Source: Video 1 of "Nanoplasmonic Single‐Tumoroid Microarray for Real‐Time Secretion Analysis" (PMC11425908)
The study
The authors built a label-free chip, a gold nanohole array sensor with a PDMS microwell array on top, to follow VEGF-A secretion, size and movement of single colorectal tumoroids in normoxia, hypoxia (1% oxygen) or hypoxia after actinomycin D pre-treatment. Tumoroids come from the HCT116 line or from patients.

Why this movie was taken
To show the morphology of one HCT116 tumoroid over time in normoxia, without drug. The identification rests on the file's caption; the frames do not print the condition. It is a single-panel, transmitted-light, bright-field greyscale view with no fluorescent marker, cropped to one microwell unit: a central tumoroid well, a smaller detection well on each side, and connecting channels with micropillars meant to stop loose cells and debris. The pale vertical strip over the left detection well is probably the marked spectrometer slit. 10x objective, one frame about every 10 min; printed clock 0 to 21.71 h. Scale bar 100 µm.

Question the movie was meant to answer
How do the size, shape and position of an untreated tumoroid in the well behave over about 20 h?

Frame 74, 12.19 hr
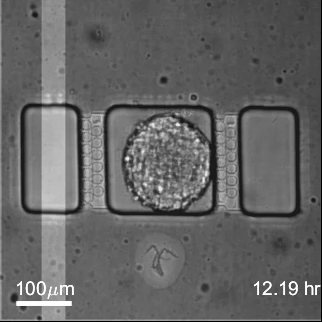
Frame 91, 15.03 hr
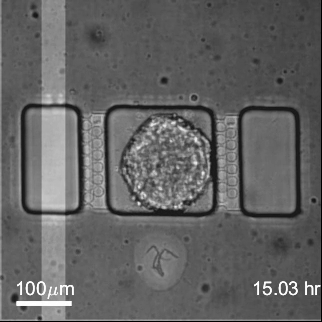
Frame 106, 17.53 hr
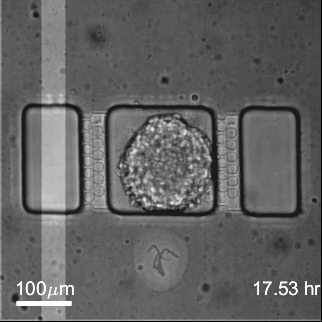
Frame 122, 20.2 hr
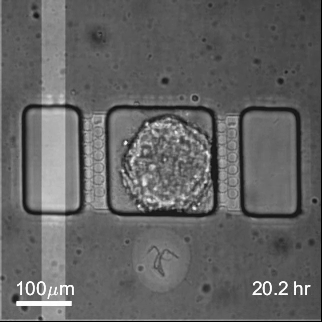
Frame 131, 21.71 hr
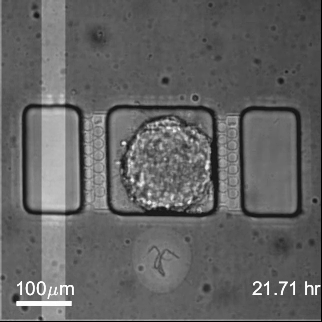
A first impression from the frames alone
Surface layers part from the compact mass on both lower flanks, then banding appears at the opposite pole as the flank bands fade. Seen: from about 17.9-18.5 h, parallel bands lie outside a bright inner rim on both the lower free flank and the corner side, most clearly at 19.2-20.4 h. By 21.04-21.71 h the flank bands are compressed or indistinct and new curved bands lie under the upper pole. The notes treat these as local loosening. The two-sided start and the switch to the opposite pole suggest one event involving the whole mass. Inference: (a) a contractile core shifts within a looser shell, first away from the lower wall and then back; (b) basal cells begin to spread on the floor and are seen below the overhanging mass; (c) the mass rocks out of plane. Option (b) would be an early wetting-like change from a rounded aggregate to one that spreads. The bands could also be interference or defocus fringes from an overhanging edge.

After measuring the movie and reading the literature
Tumoroid edge flattens and layers late in culture
In one of one tumoroid measured, the sharp dark edge at the lower right softens late in the movie and cell-like bands appear outside an inner rim, which may mean that edge cells begin to spread but could also be loosening or an optical effect; the mass does not shift in the plane, and no switch of bands from bottom to top could be shown.

What would settle the cause, a z-stack, a cell label or a longer recording, does not exist for this movie. The cause is therefore a judgement about one tumoroid.

The tumoroid starts as a smooth ball with a dark refractive edge, enlarges, and rests against the right and lower walls. By eye, frames 110-126 show irregular bands outside a bright inner rim on both lower flanks, and frames 127-131 show curved bands below the upper pole. The first reader's picture is largely right.

The numbers support less. On the lower right, contrast organised along the edge rises from 0.30 to 0.50 and falls to 0.34. On the lower left it falls throughout, so one of two flanks passes. The left box, meant as a negative control, reached 0.60, and early single-edge frames also score high, so this measure does not identify bands by itself. After 17 h, flank and top correlate at -0.17, inside the movie's ordinary range; a stronger -0.40 came from a measure with a clipped edge. No switch between poles is shown.

The clearest change is that the dark edge at the lower right, which I take to mark a steep side, fades from grey 62 to 89 after 15 h, while texture appears outside it from about 16 h. The lower-left edge fades and then partly returns; the top and left do not fade. A corner patch became textured as early as 10-11 h, perhaps because the mass edge entered it, so the onset is uncertain. Raw chip sharpness and wall fringes stay stable, so whole-field refocusing is unlikely; a local optical effect is not excluded.

The core's measured net in-plane motion is at most 1 px, near the tracker's error of about 1 px, so a large excursion away and back is not supported. Early spreading of edge cells fits best at about 0.45, ahead of surface loosening against the walls (0.30) and local fringes (0.20). That the outer cells are basal or attached is inference.

One of five other movies, untreated hypoxic HCT116 (S2), looks partly alike by eye; the drug-treated HCT116 becomes granular instead, and three patient-derived movies show no match on overview sheets. None was measured.

The paper's Figure 6 plots silhouette size and displacement, and the passages read do not describe edge spreading. Tumour spheres spreading on adhesive surfaces are well known, so this is at most another example, with a caution: in such a well, projected area might include flattening.

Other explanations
1. Loosening, growth and rearrangement of surface cells against two walls, without floor spreading. For: contact on the right and lower walls, loose bright cells at the left margin, bead-like surface cells in S2; the high left-box value fits a change not confined to the lower flanks. Against: texture outside the lower-right rim has low contrast, unlike the beads. About 0.30.
2. Local defocus or refraction fringes from an overhanging or tilting edge. For: single-plane bright field; a local height change would leave chip focus unchanged, so the focus checks do not exclude it. Against: the bands hold irregular pieces over successive frames. About 0.20.
3. Core shift away from the lower wall and back (reader's a), or rocking (c). Against: core displacement in sampled frames 102-129 runs from -0.4 to +0.6 px vertically and -0.2 to +1.0 px horizontally. With an injected excursion peaking at 3.6 px, the tracker followed it with errors up to about 1 px (for example -3.3 injected, -3.4 recovered; -3.0 injected, -2.0 recovered). So shifts above roughly 2 µm are unlikely and smaller ones are not excluded; pure out-of-plane tilt is untested. About 0.05.

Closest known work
Nearest: PMC10690954 (opened at passages): pancreatic cancer spheres moved to normal plates adhere and spread radially in bright-field movies over 60 h, in all lines but one. Same: tumour sphere on an adhesive surface. Differs: tumour type, scale, and no confining walls.
PMC12442610 (opened at passages): breast carcinoma spheroids on fibronectin; controls show a cap, a foot and a precursor film at 3-5 h. Differs: matrix coating, faster.
PMC5691206 (opened at passages): aggregates on fibronectin spread by a monolayer precursor film.
What is left as new: only the setting (HCT116, gold nanohole floor, walled microwell), and only if spreading is confirmed. Searches for HCT116 spheroid spreading gave no direct match in titles and abstracts; openly licensed papers only.

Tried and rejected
Threshold segmentation leaked over the empty left floor after about 14 h and was clipped by my well box; its areas and sector profiles, including an apparent all-round rim fading, are not used. Ray-based edge radii were captured by wall shading; the same measure gave lower-right band coherence 0.48, 0.74, 0.54, 0.48 (for), but lower left 0.42, 0.45, 0.36, 0.39 and no lower-left rim fading (against). Corner patches in a check lay on walls. Edge-normal anisotropy did not rise on the flanks beyond earlier values and also scores a single dark edge. Whole-mass switch, in-plane core excursion and global refocus were tested and not supported. Not run: the same measurements on S2 and S3.

